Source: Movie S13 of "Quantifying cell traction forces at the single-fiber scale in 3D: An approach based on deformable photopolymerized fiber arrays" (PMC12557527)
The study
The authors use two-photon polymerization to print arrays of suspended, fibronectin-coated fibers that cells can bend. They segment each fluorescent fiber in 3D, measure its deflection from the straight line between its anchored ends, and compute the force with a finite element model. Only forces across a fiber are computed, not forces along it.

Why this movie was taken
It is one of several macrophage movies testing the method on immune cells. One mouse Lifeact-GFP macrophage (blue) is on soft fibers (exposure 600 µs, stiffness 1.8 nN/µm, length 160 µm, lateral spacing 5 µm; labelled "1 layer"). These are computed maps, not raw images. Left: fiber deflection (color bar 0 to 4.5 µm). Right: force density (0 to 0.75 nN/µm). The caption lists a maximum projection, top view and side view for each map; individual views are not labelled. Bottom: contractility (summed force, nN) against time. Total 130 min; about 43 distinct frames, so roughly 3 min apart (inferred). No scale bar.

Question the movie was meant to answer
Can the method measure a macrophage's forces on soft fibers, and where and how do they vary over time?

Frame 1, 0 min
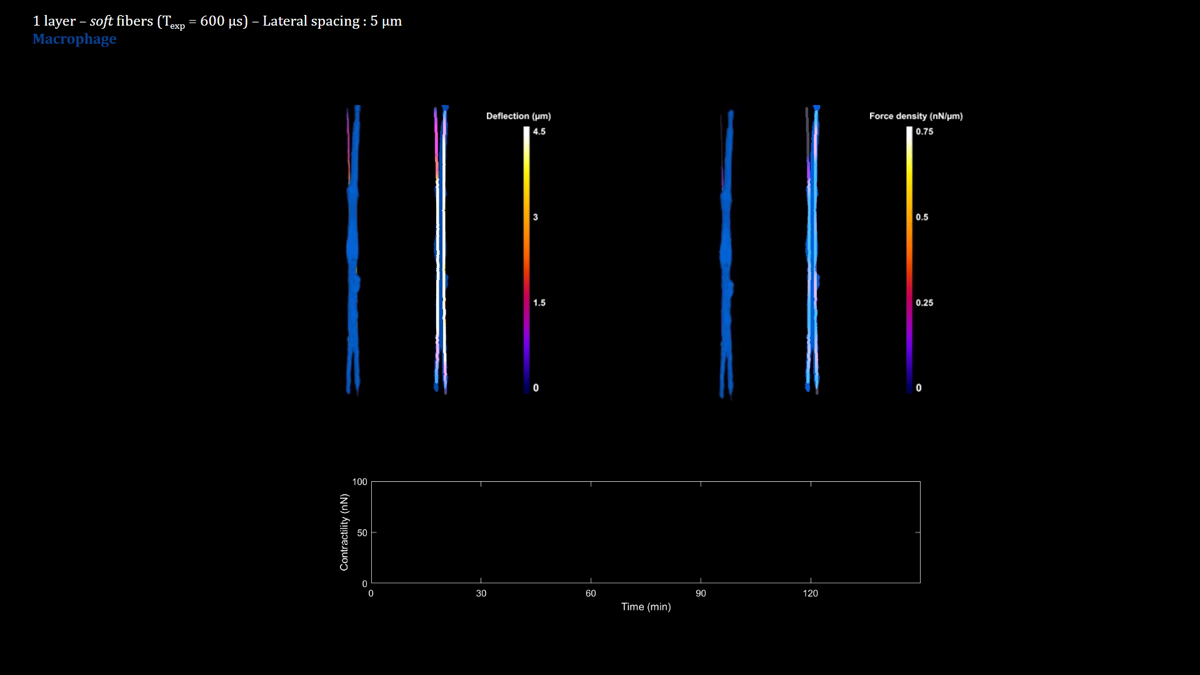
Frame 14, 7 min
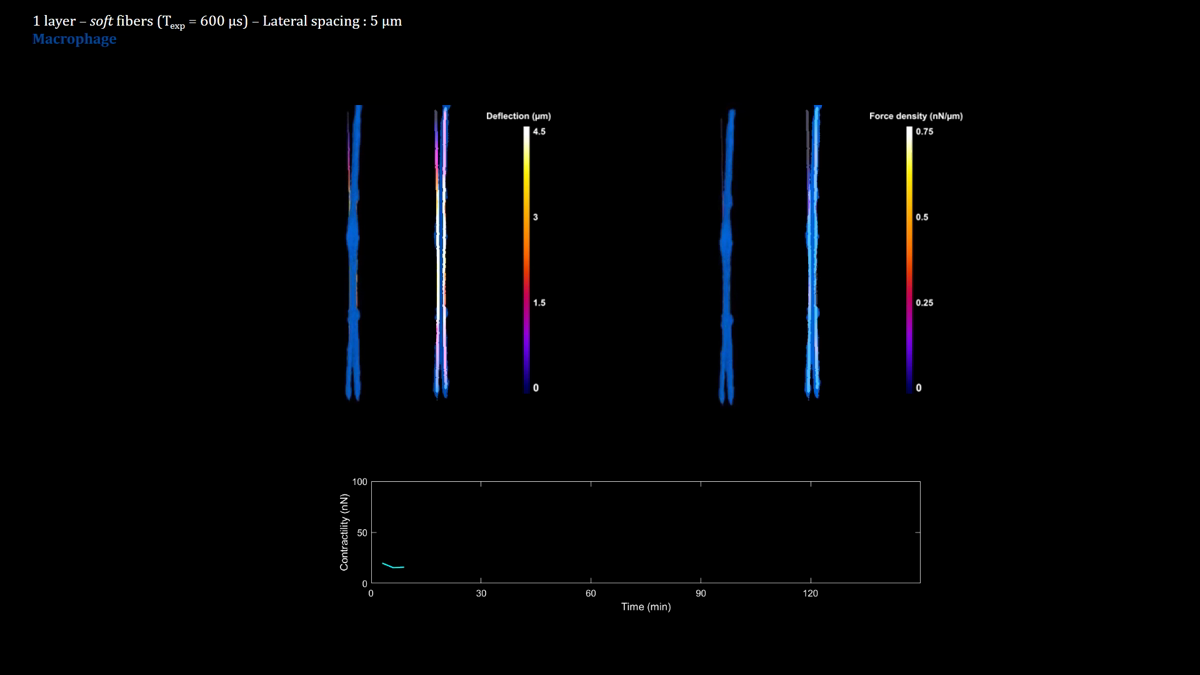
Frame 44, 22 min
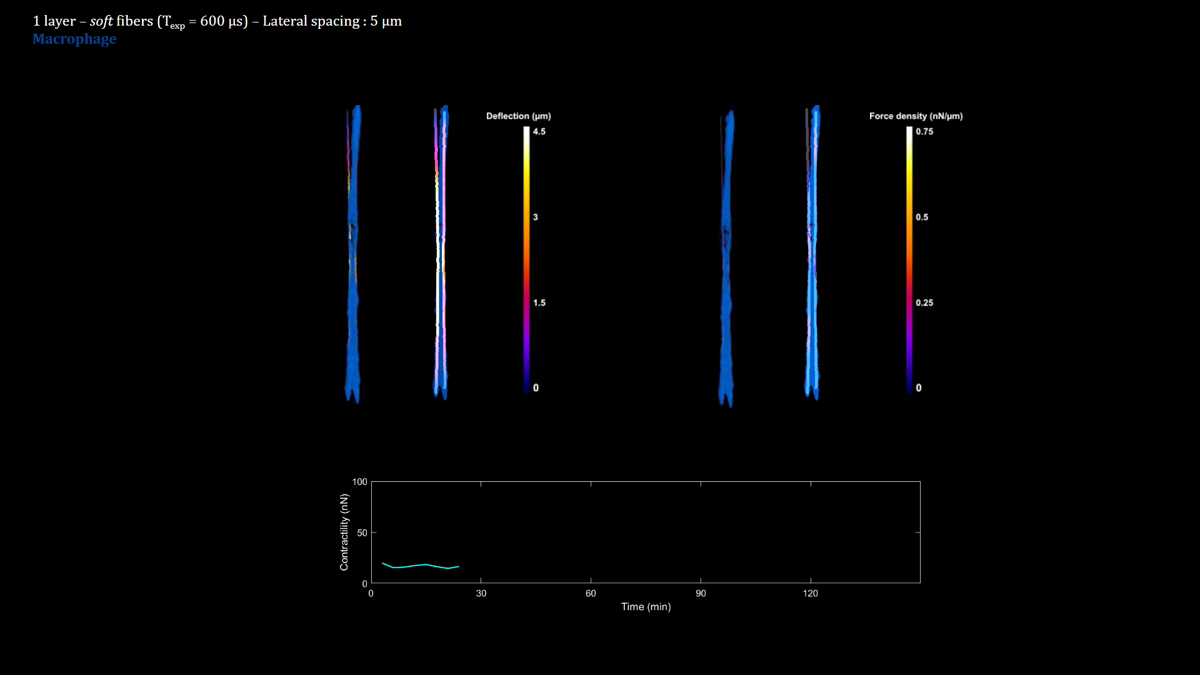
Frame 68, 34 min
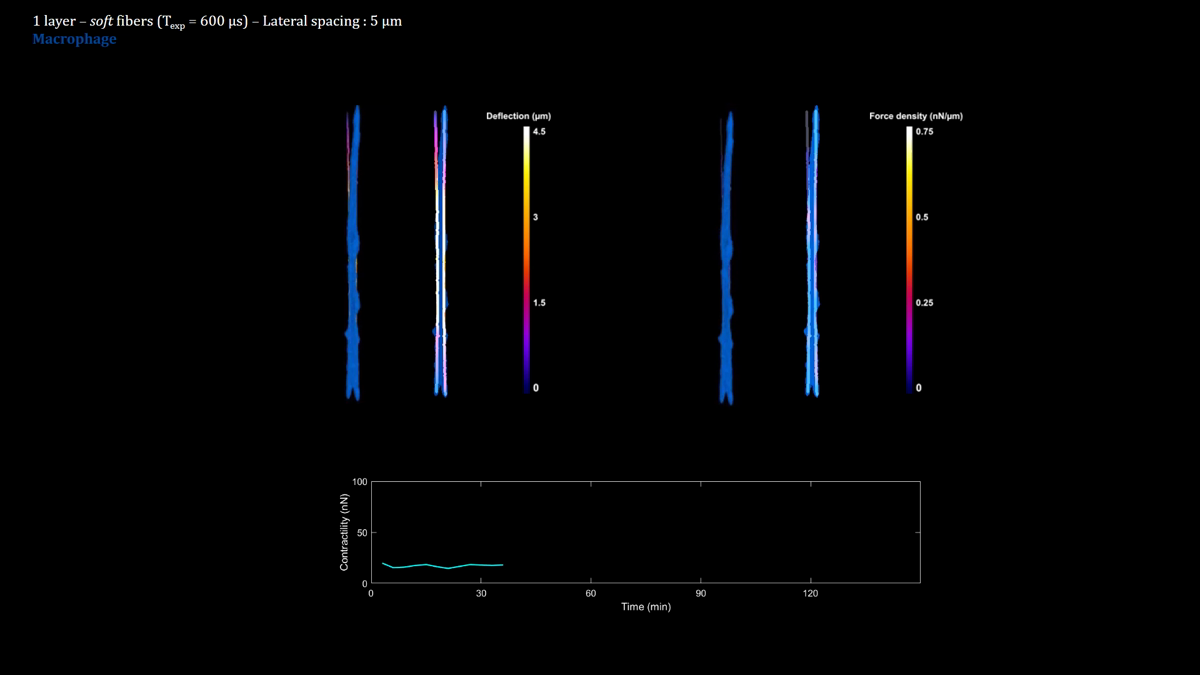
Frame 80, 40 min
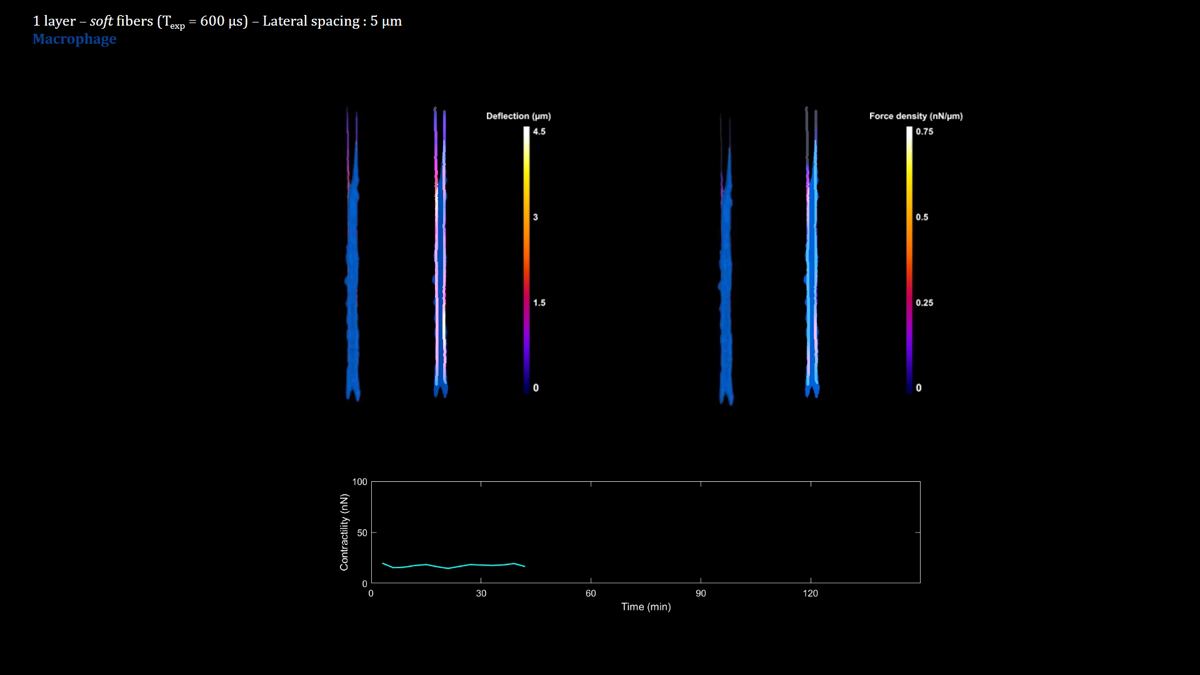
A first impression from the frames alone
A foot-like flare at the anchor is lost 10-15 min before the arm retracts, and a similar one forms when the new arm reaches its own anchor. Seen: from 0 to about 22 min the single arm ends in a widened cap at the fiber's anchored end. By about 26-34 min the cap has become a rounded or pointed tip, although the arm has hardly shortened. The arm thins at 37 min and has retracted by 40 min. At 127-130 min the new arm again ends in a broadened, hooked tip at the neighbouring fiber's anchor. Inference: a contact on the rigid support may act as a clamp, and its loss may commit that end to retraction while total pull still looks steady. This would be an early step not visible in the contractility curve. Caution: the early cap is flat-topped and could be cut by the edge of the rendered volume.

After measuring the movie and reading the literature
Macrophage arm tip narrows before pulling back
In this one macrophage an arm narrows at its far end before snapping back, but the apparent wide 'foot' is mostly the arm cut off by the edge of the displayed volume, and in the same and related movies narrow tips can stay put for two hours and an arm can snap back without ever having a foot.

The clamp idea needs raw actin beyond the displayed region and an adhesion marker; neither is available. The test that could be run, whether losing the cap predicts retraction, came out against it.

A macrophage stretched along two soft fibers keeps one arm at the upper fiber end for 36 min, then pulls it back by about 19 um in 3 min (scale inferred). The first reader saw a foot-like cap lost 10-15 min earlier.

Seen. The flat cap is a cut: the cell's top row is identical at 12 of 12 time points from 3 to 36 min and again at 126-129 min. At first the cut end is as wide as the arm (ratio 0.88-1.10); only a 1-2 pixel hook in one view suggests spreading. The end then narrows from 5-6.7 to 3-4 pixels while the arm behind stays about 6-8, at all three thresholds tried. By ratio this starts at 15 min; in absolute width it falls below its starting value only at 27 min, which fits the reader's timing. Contractility stays at 14-19 nN until 39 min, then falls to 8.4 nN. The late 'foot' forms when the new arm reaches the same boundary, and only two time points follow.

Counts. Across four macrophage movies, 4 of 5 upper ends narrow within about 25 min before or during withdrawal, but only 3 of 5 while still at the boundary. The S15 upper end loses its flat top more than an hour before steady recession. In S13, 2 of 2 lower ends stay at their anchors for two hours although usually narrow (ratio 0.55 or less at 41 of 43 times on the right, 25 of 43 on the left). One S15 lower arm retracts quickly without ever having a cap. So 4 of 8 followed ends break the rule.

Untested. Cause and mechanism. The walls are cell-repellent, but this was shown for other cells, so a small patch at the fiber root remains possible. The raw stack is larger than the rendered region, so the authors could look. The summed across-fiber force could not register such a patch (inference).

Best reading: ordinary narrowing and slippage at a crop boundary before retraction. Fig. 4E shows receding, pointed ends in raw images, without this sequence. The nearest paper opened, on growth cones, finds that tip collapse leads to retraction in 14 of 25 cases (PMC3705140). What is new is one macrophage arm on a suspended fiber.

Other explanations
1) Adhesive foot on the wall or fiber root that clamps the arm and commits it when lost: about 0.10. For: small hook at 3-12 and 126-129 min in S13 and 6-9 min in S14; absolute narrowing 12-15 min before the jump. Against: 4 of 8 followed ends do not obey it (2 S13 lower ends, S15 upper end, S15 lower arm); cell-repellent walls. Untested: raw actin past the crop, adhesion markers.
2) Crop, threshold and drift effect with no real change of tip shape: about 0.15. For: mask is binary, ends are 3-7 px, fiber ends jitter by several rows, and any arm slipping through a fixed plane shows a narrower section as its tapered end passes. Against: same result at three thresholds; the tip slipped only about 1.6 um while width halved.
3) Turning or coiling of a flattened end round the fiber, changing projected width: about 0.05. For: coiling of protrusions is known (PMC10497540). Against: views narrow together; no coiling resolved at 3 min.
4) Steady total force hides an early step: the timing is seen, but the sum covers both fibers and only across-fiber forces within the crop, so it cannot test a clamp.

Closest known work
Nearest opened: PMC3705140, growth cones: every collapse begins with degradation of the lamellipodium at the tip; 14 of 25 go on to retract, the others hold position. Same: loss of a broad tip can precede retraction but does not commit to it. Differs: neuron-like cells, flat substrate. Left as new: a single macrophage arm on a suspended fiber showing narrowing 12-25 min before retraction.
PMC8942371 (opened): RhoA-GTP rises and traction falls before retraction onset, over seconds to tens of seconds. Differs: flat gel, local traction, much shorter times.
PMC10497540 (opened): protrusions coil on suspended fibers; coiling greatly diminished at the retracting edge. Differs: no anchors, no macrophage.
PMC7374753, PMC9982589 (search abstracts only; not opened): force-bearing protrusions and tips on suspended fibers.
PMC12557527: source, opened. Nine searches found no report of a macrophage foot at a fiber anchor; a limited search.

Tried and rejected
Flare wider than arm: rejected in the main projection (0.88-1.10). Natural flat end: rejected, constant row 105. 'Narrow tip means prompt retraction': fails at 2 of 2 S13 lower ends. 'Retraction needs cap loss': fails for the S15 lower arm. My earlier wording that narrowing was monotonic, and repeated in 3 of 3 movies, was too strong and is withdrawn. My earlier statement that lower tips are pointed throughout is narrowed to the counts given. Force change before retraction: none before 39 min. Local force at the tip not quantified, because the blue mask is blended over the colour map. Second-column automated mask misfires after 42 min and was not used. Failed runs: a check (memory), part of a check (redone).

